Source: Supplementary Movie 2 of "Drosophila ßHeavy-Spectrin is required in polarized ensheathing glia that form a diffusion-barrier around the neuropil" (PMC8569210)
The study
The authors examine ensheathing glia, which lie between the neuropil (synapses and dendrites) and the cortex (neuronal cell bodies). They remove these cells genetically and test how a dye moves in the brain.

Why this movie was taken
It is the ablation half of a dye injection assay; Movie 1 is the control. A dissected third-instar larval brain expresses the cell-death genes rpr and hid in ensheathing glia (UAS-rpr; 83E12-Gal4AD; repo-Gal4DBD, UAS-hid). Texas Red-conjugated 10 kDa dextran (presumably the magenta) was injected into the neuropil of one hemisphere (left) about 5 min after preparation. The other hemisphere is on the right. Green is not explained for this genotype; in the control it is a membrane GFP in ensheathing glia. Single-panel confocal view, 46 frames over about 20 min, roughly 27 s apart; printed clock in min:s. Scale bar 50 µm (from the matching figure).

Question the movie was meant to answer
Without ensheathing glia, where and when does dye signal appear in the uninjected hemisphere, in neuropil and in cortex?

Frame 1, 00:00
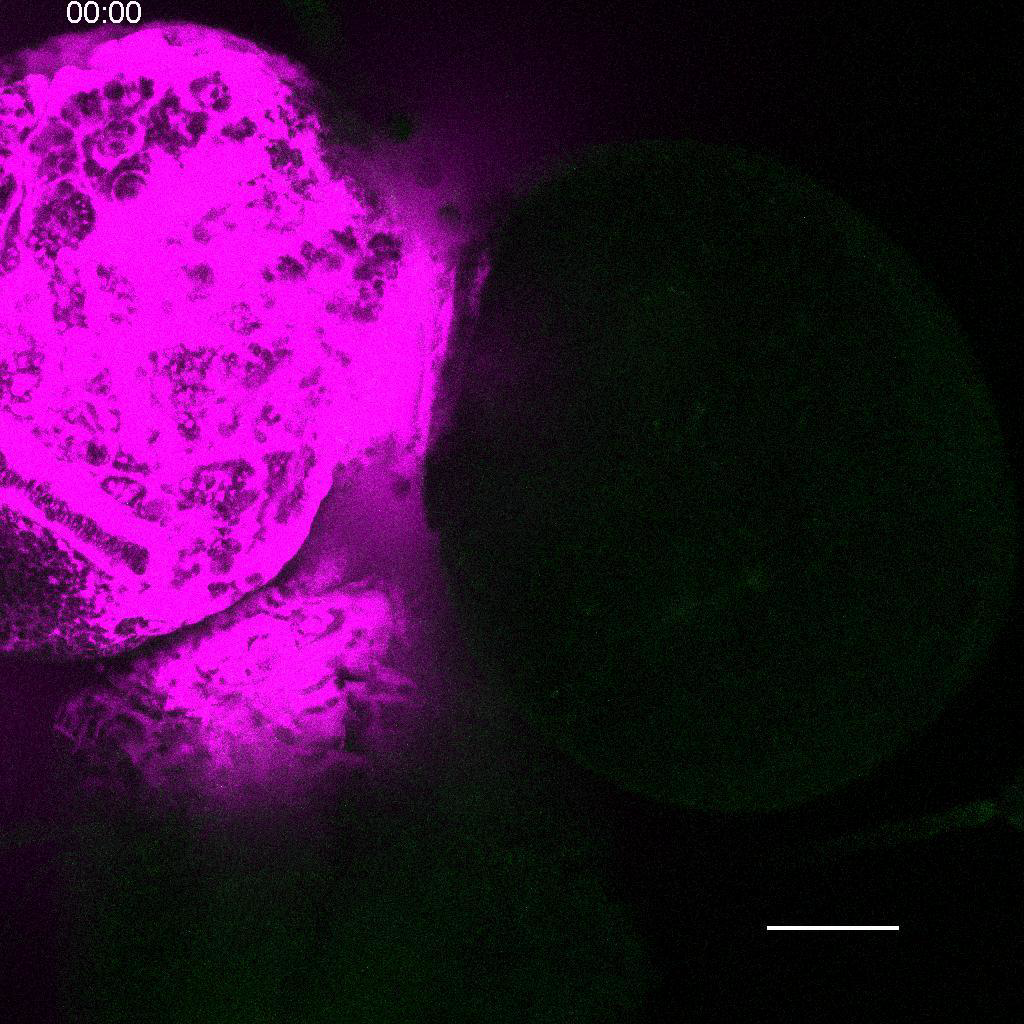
The two hemispheres of this larval brain each have a synapse-rich neuropil core surrounded by a cortex of neuronal cell bodies and dividing progenitors. Ensheathing glia normally wrap the neuropil, cortex glia enclose the cell bodies, and surface glia form the blood-brain barrier, sealed by septate junctions in the subperineurial layer. The hemispheres are joined by commissural tracts across the midline. A 10 kDa dextran is too large and hydrophilic to cross membranes, so it reports where extracellular space is continuous. With rpr and hid killing the ensheathing glia, the test is whether dye entering the other hemisphere stays in neuropil or also reaches cortex.

Dextran already pervades the injected hemisphere, outlining rounded, dye-excluding cell bodies and a palisade that is probably optic-lobe neuroepithelium. It therefore reaches cell-body territory as well as the core, but saturation and the injection wound prevent attributing this to glial loss. Dye extends to the medial edge and into a neighbouring tissue patch, with a diffuse haze between the lobes that may be leakage or out-of-focus light. The uninjected hemisphere is mostly dark, but a faint, structureless haze already reaches about 50 µm in from its medial edge. This could be dye that crossed before imaging began or scattered light, so the baseline is not quite clean. The listed genotype includes no GFP reporter, so the lack of a labelled glial sheath cannot show whether ablation worked.

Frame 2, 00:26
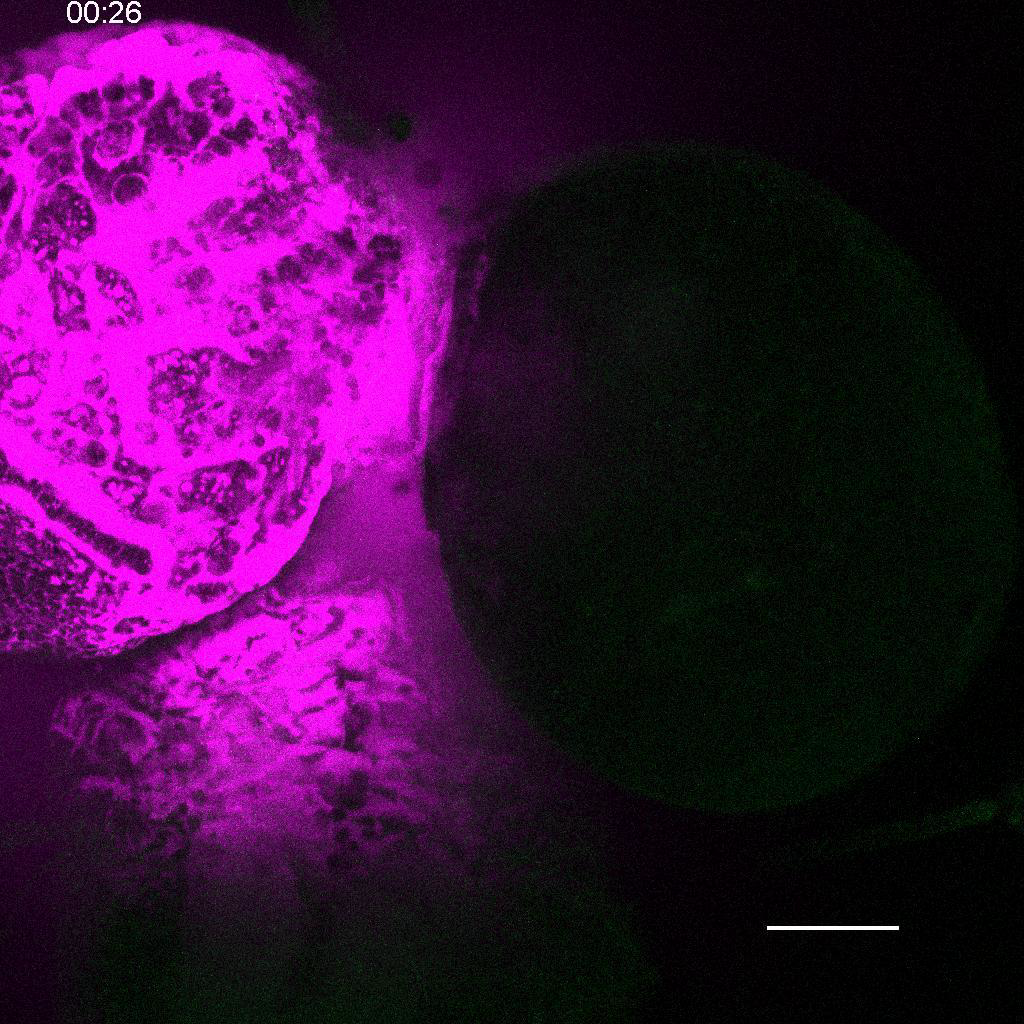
Dextran is moving out of the overloaded hemisphere down its concentration gradient. The injected lobe is less saturated, so groups of dye-excluding cell bodies and their intervening spaces stand out more clearly. In the adjoining tissue below, probably central brain or nerve cord, dye has advanced roughly 20-40 µm in 26 s, outlining streaks and rounded profiles that were dark before. That pace suits a 10 kDa tracer diffusing through continuous extracellular space, perhaps helped by residual injection pressure.

The haze between the lobes has also brightened and spread along the uninjected lobe, favouring real leakage into the bath over out-of-focus light alone. It stops sharply at much of that lobe's surface, as expected if the surface glial barrier is intact. Inside, the medial haze seen at the start has brightened by about 40% and is becoming patchy, while a fainter rounded haze is just emerging deeper in the lobe. Dye is therefore probably entering the tissue, most likely its neuropil, although some scattered light may contribute. A few very faint patches at the medial rim are too weak to identify as cortical entry.

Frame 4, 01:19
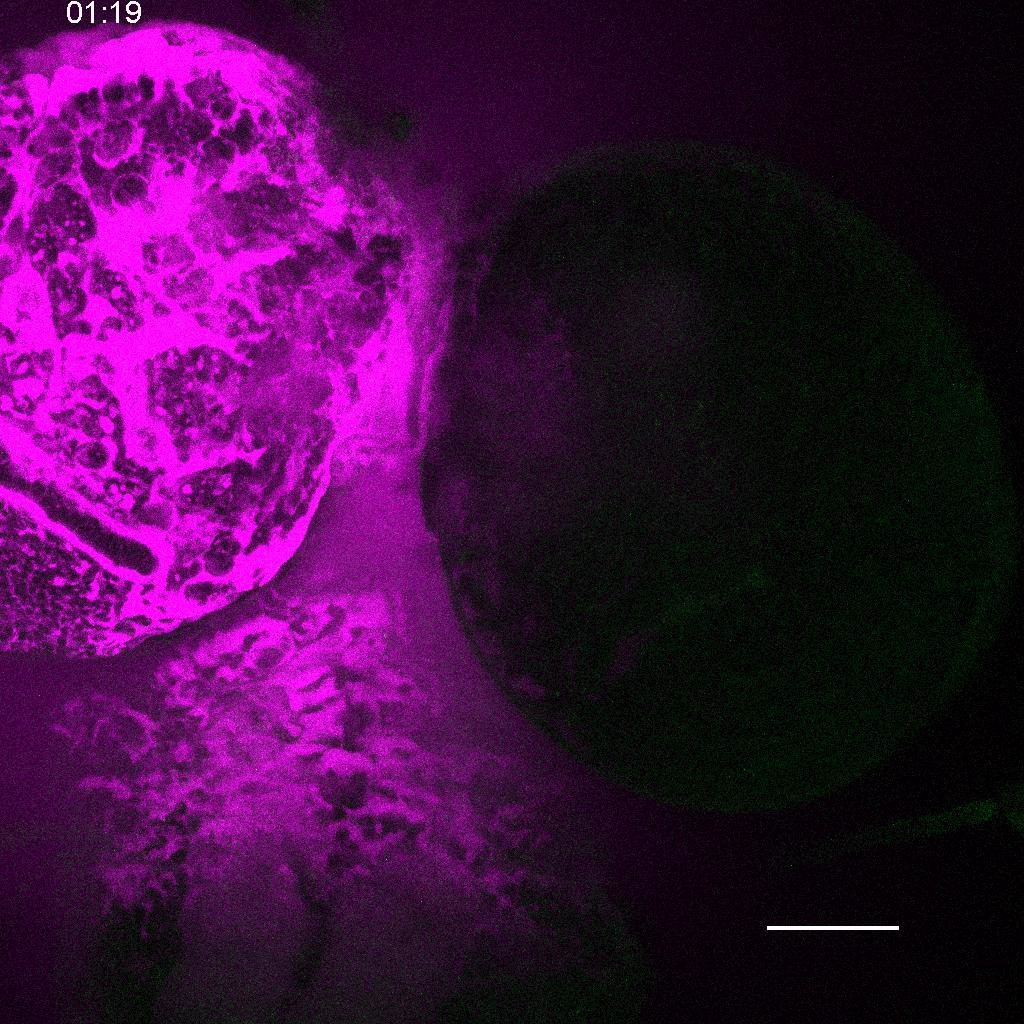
Dextran is continuing to spread from the injected lobe, and clearly structured signal is emerging inside the uninjected hemisphere. The medial haze noted earlier has strengthened over both intervals into a patchy domain with a more definite edge, which favours real entry over scattered light. Deeper in the lobe, a smooth, rounded domain is now faintly filled. It resembles a round neuropil domain that glial GFP outlines in the control movie, so it is probably neuropil. Faint patches between dark, rounded profiles follow the medial rim toward the nerve cord, and a slightly deeper patch lies beside faint curved lines. The rim patches may be dye seeping between cortical cell bodies, but they are too dim to tell a route through the tissue from leakage across the surface glia. The far side remains dark.

In the adjoining tissue, dye has moved another 20-40 µm, outlining cells along its flanks and faintly filling two smooth domains either side of a dark midline. That pairing suggests nerve-cord neuropil, with the dark margins probably cortex not yet reached. Meanwhile the injected lobe keeps losing signal, including a smooth medial area that may be neuropil, while the bath haze spreads, consistent with dilution and leakage, though bleaching could contribute.

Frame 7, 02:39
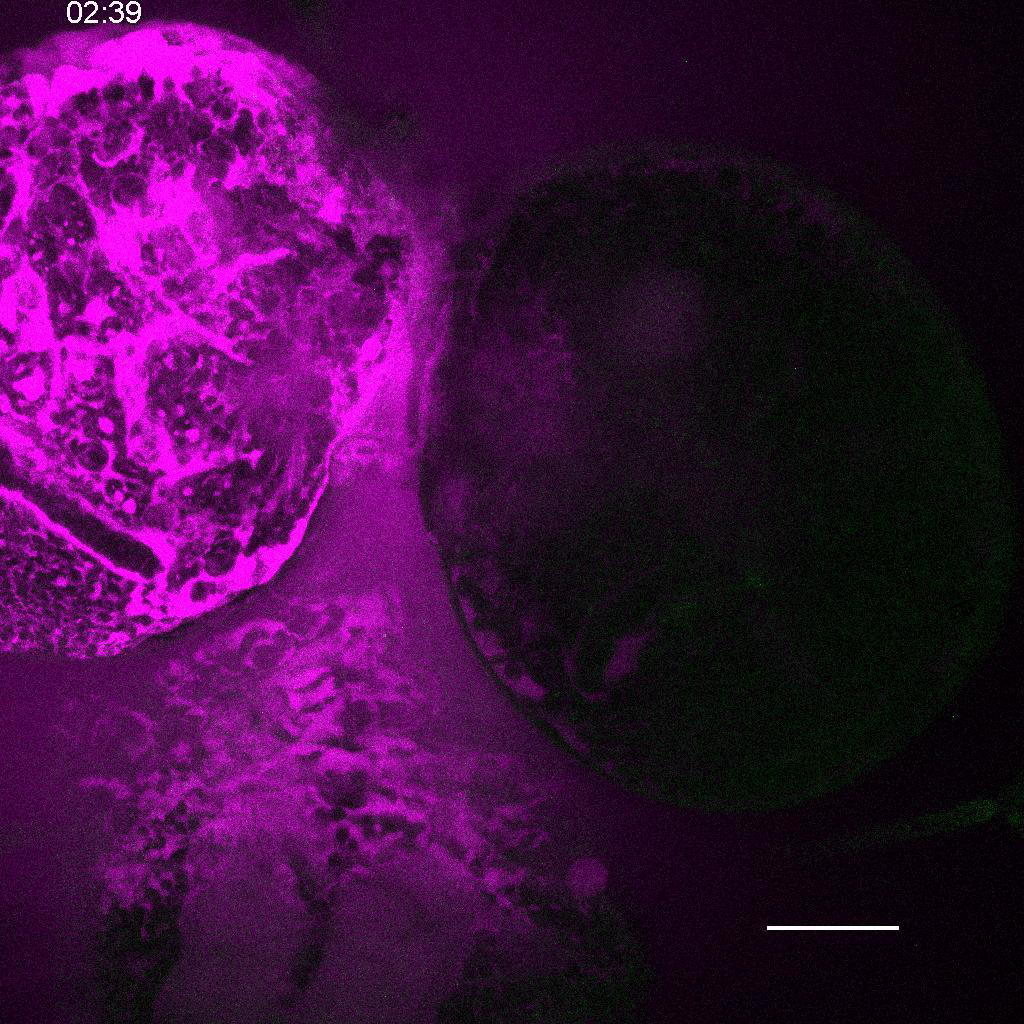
Dextran is now entering cell-body territory as well as deeper tissue in the uninjected hemisphere. Along its medial rim toward the nerve cord, the faint patches noted earlier have strengthened steadily into bright gaps around dark, rounded cells, the pattern of tracer moving between cells in the cortex. Deeper, the curved lines now clearly bound a smooth dark band roughly 10-15 µm wide, with the bright patch against its inner face. The band resembles the palisade in the injected lobe, so it is probably optic-lobe neuroepithelium, with dye running in the spaces along its faces rather than between neurons. The medial haze and the rounded domain have brightened further; both look smooth, so are probably neuropil, although without a neuropil marker this is inferred.

Faint profiles also appear along the upper rim, next to the spreading bath haze. Dye there could be in the perineurial layer outside the septate barrier, so leakage from outside remains an alternative to passage from neuropil.

In the nerve cord, the paired neuropil domains have gained roughly 40-50%, while lateral cortex remains much dimmer, so dye distribution there is still compartmental. The injected lobe continues to fade.

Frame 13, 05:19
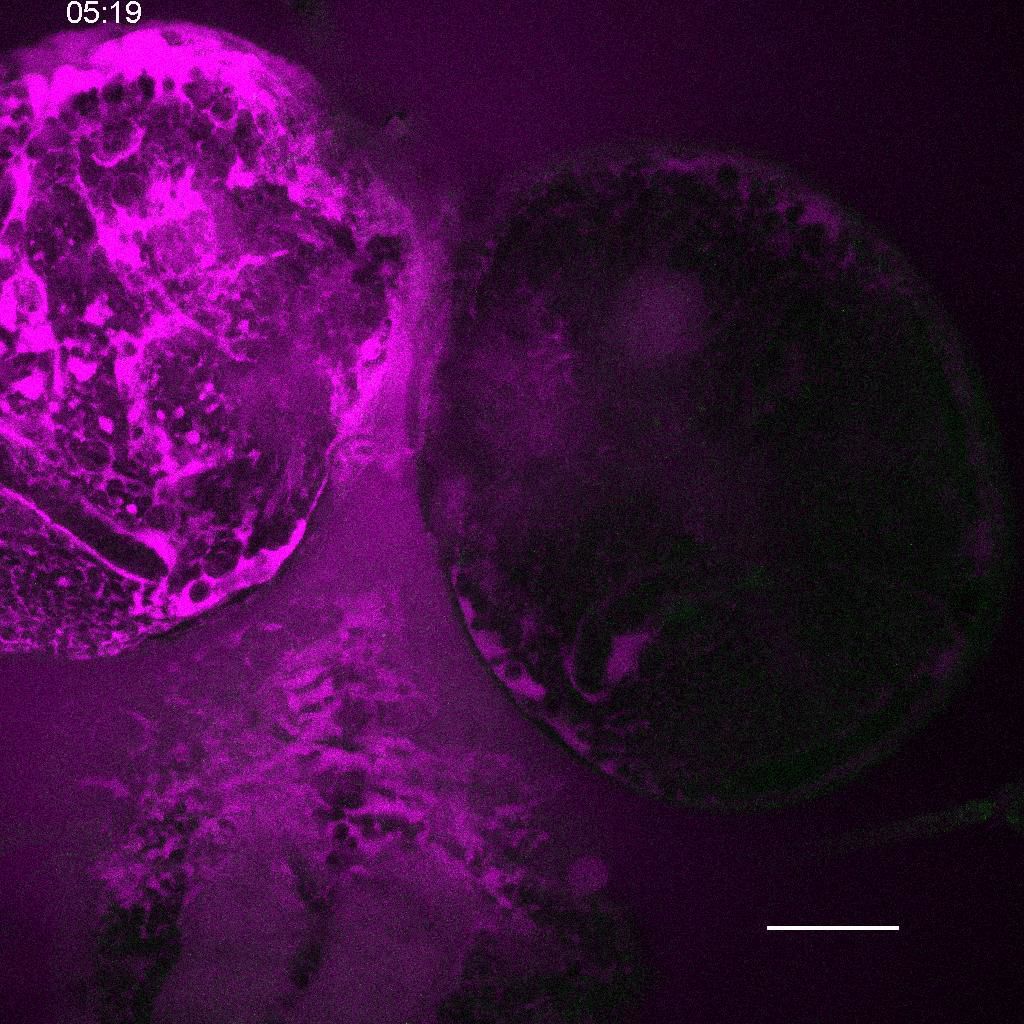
Dextran is now spreading through the cortex around much of the uninjected hemisphere. Along the upper rim, the faint profiles have strengthened gradually into a network around dark, rounded cells, now a few cells deep, so dye there is no longer confined to the perineurial layer. Patches have appeared on the far lateral rim, the medial rim gaps have brightened, and the patch beside the probable neuroepithelial band has nearly doubled. From that band a faint line now arcs toward the lateral rim, with a fine mesh appearing on its inner side.

Much of this cortical signal exceeds the adjacent bath, so it is not simply local bath showing through. This does not establish an internal route: in the control movie, with ensheathing glia present, the cortical rim also outshines its bath by this time. Dye retention, earlier higher bath levels and passage through the brain are all possible. Dark tissue lies between the upper cortex and the probable neuropil domains, in the control too, so the path is not visible here.

Those domains are still filling: the rounded one has gained almost half and the medial one about a sixth. Lateral nerve-cord cortex remains much dimmer than neuropil, while the injected lobe and the tissue just below it fade, consistent with continued washout plus possible bleaching.

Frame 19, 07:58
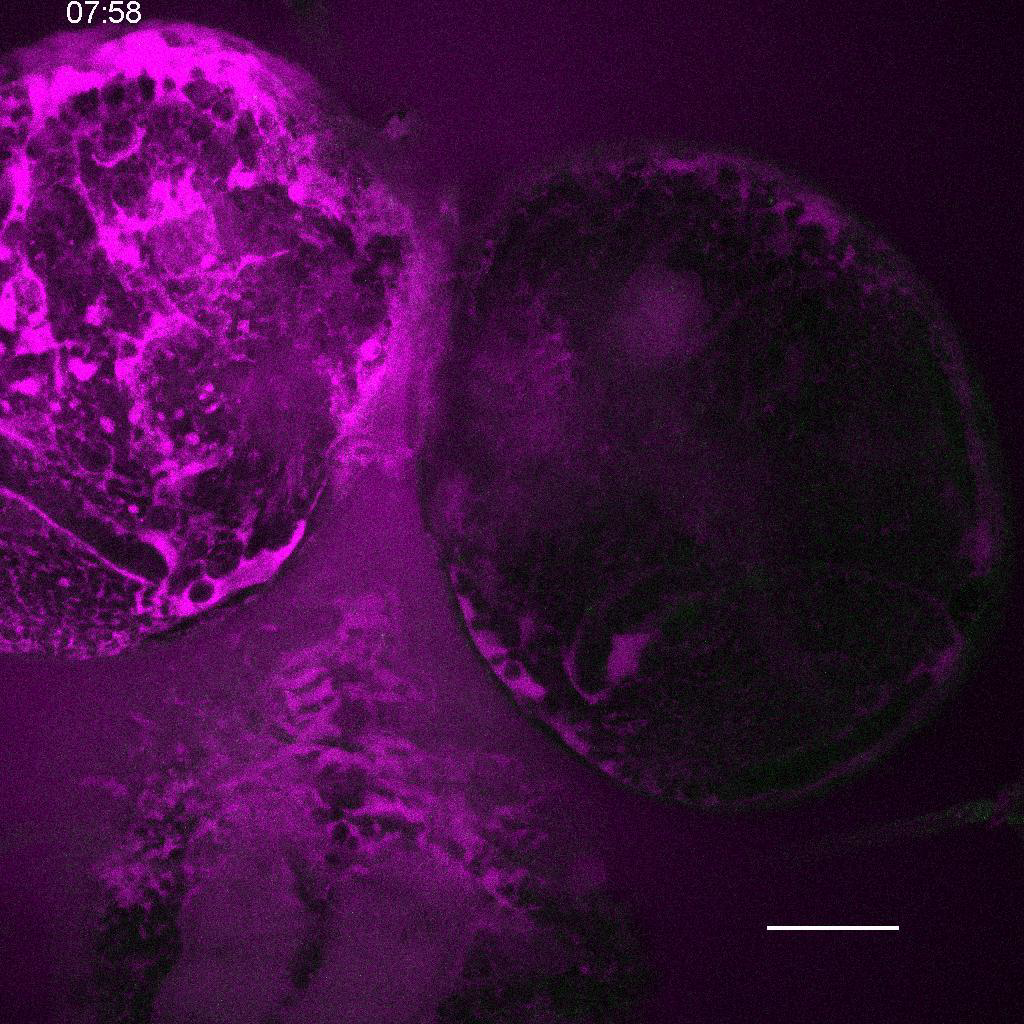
Dextran is increasingly outlining the lateral half of the uninjected hemisphere along narrow spaces between tissue compartments. The arc, already faintly present at 05:19, has sharpened along most of its length. It runs from the line around the probable neuroepithelial band to the lateral rim, where patches are brightening too, so it probably marks a glia-lined interface around optic-lobe tissue. The arc emerged along most of its length together, so the direction of flow cannot be read. The tissue it encloses is dim but not empty: a fine mesh between cells and a smooth oblique streak have strengthened, consistent with slower filling of tightly packed tissue than of the gap around it.

The upper cortical network has strengthened and extends farther down the lateral side. Signal at the lower lateral edge lies outside a smooth dark band, probably a second stretch of neuroepithelium near the surface, so it may be perineurial dye rather than cortical entry.

The probable neuropil domains have brightened only modestly and remain dimmer than the brightest cortical gaps. Since those gaps may pool dye, this brightness difference does not establish which compartment received more.

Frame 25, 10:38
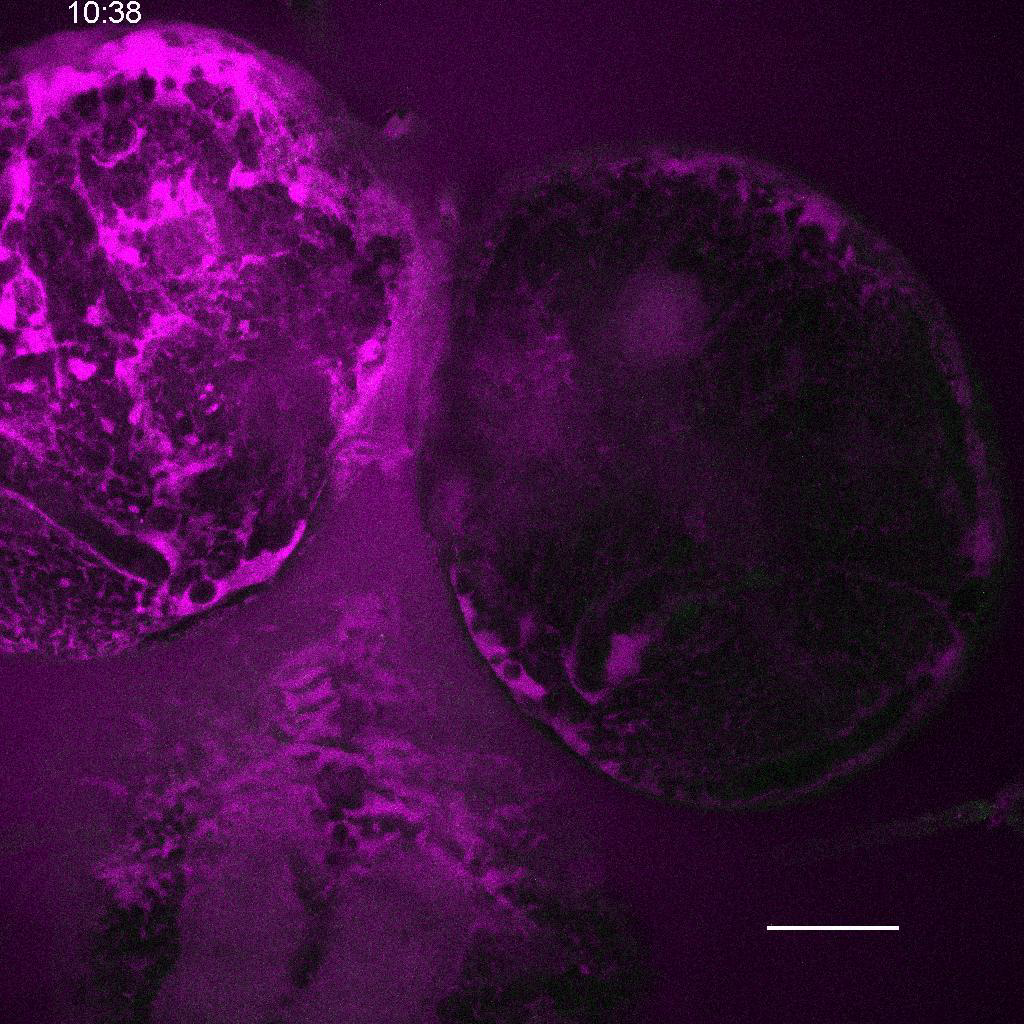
Dextran spread has slowed, but the compartments of the uninjected hemisphere are not slowing together. The probable neuropil domains are now almost flat, with the rounded domain gaining only a few percent, whereas the upper cortical network has gained about a tenth and the lateral rim about a quarter. Some of the lateral signal may be perineurial. The arc has strengthened most near its lateral end, and the tissue it encloses still carries a faint mesh between cells. The outer tissue therefore keeps accumulating tracer after neuropil has nearly levelled off, as expected if narrow or tortuous extracellular paths delay its arrival.

The injected lobe has faded a little further but is still much brighter, so the hemispheres have not equilibrated. Neuropil entry is probably now nearly balanced by onward spread, loss to the bath and perhaps bleaching. The nerve cord's neuropil domains are nearly steady and its lateral cortex is still much dimmer. Dye access to cortex is therefore regionally uneven. In the control movie at a similar time, the rim is also bright and still gaining, so this lag does not by itself reveal the loss of ensheathing glia.

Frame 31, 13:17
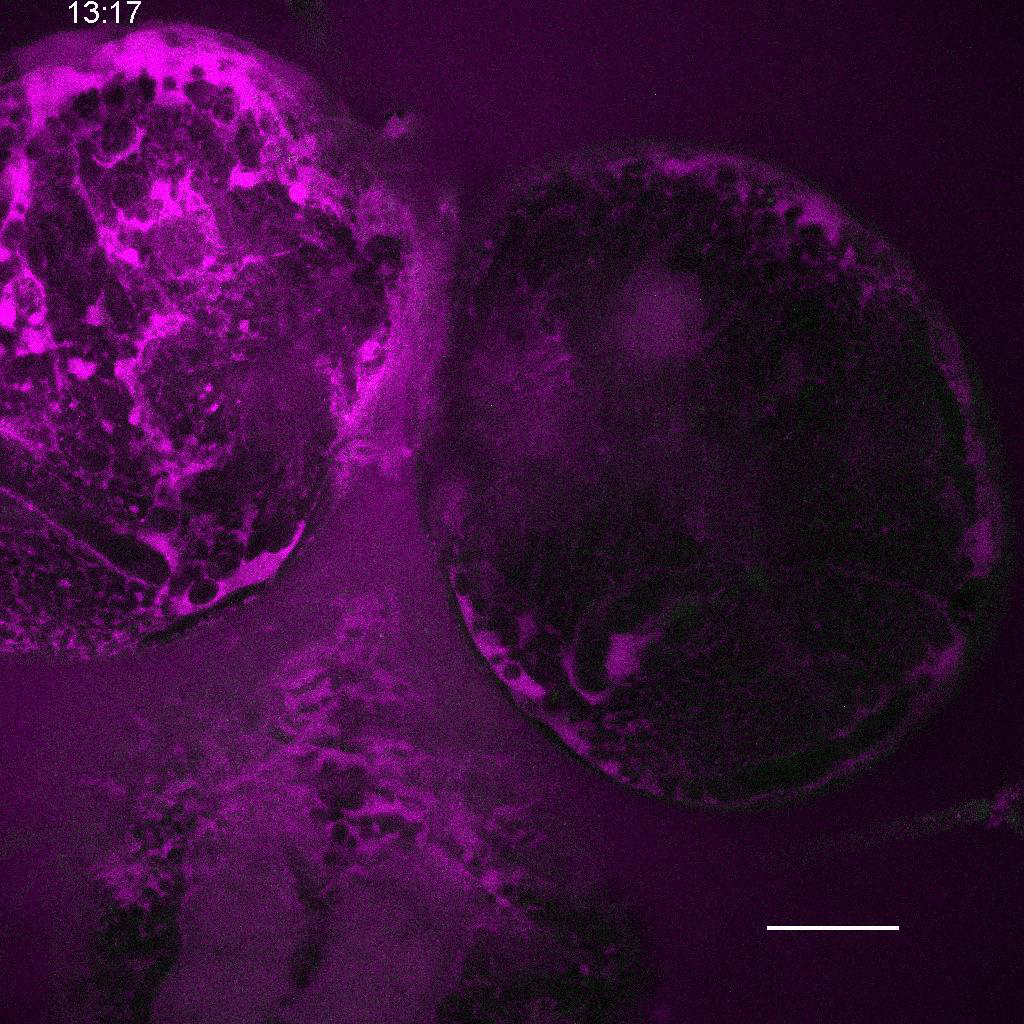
The dextran distribution is now close to a slow steady state: no new compartment of the uninjected hemisphere fills over these 160 s. Its medial gaps, deep patch and arc persist, and the probable neuropil domains hold or lose a few percent. The upper cortical network still gains about 5% and the lateral rim about 12%, so tracer is still accumulating slowly in the outer tissue.

Cell bodies in both hemispheres still exclude the dye as dark, rounded profiles, which indicates that most membranes remain intact and that the tracer is still extracellular. The dark line between the medial gaps and the bath also remains, as expected if the surface barrier there is holding.

The injected lobe fades by about 9%, at much the same rate in its dim smooth tissue and in most of its brighter spaces. Only the very brightest pools seem to hold steady, and those have been too close to saturation to read. The lobe remains far brighter than its partner, so limited connections, rather than an exhausted source, probably restrict further transfer.

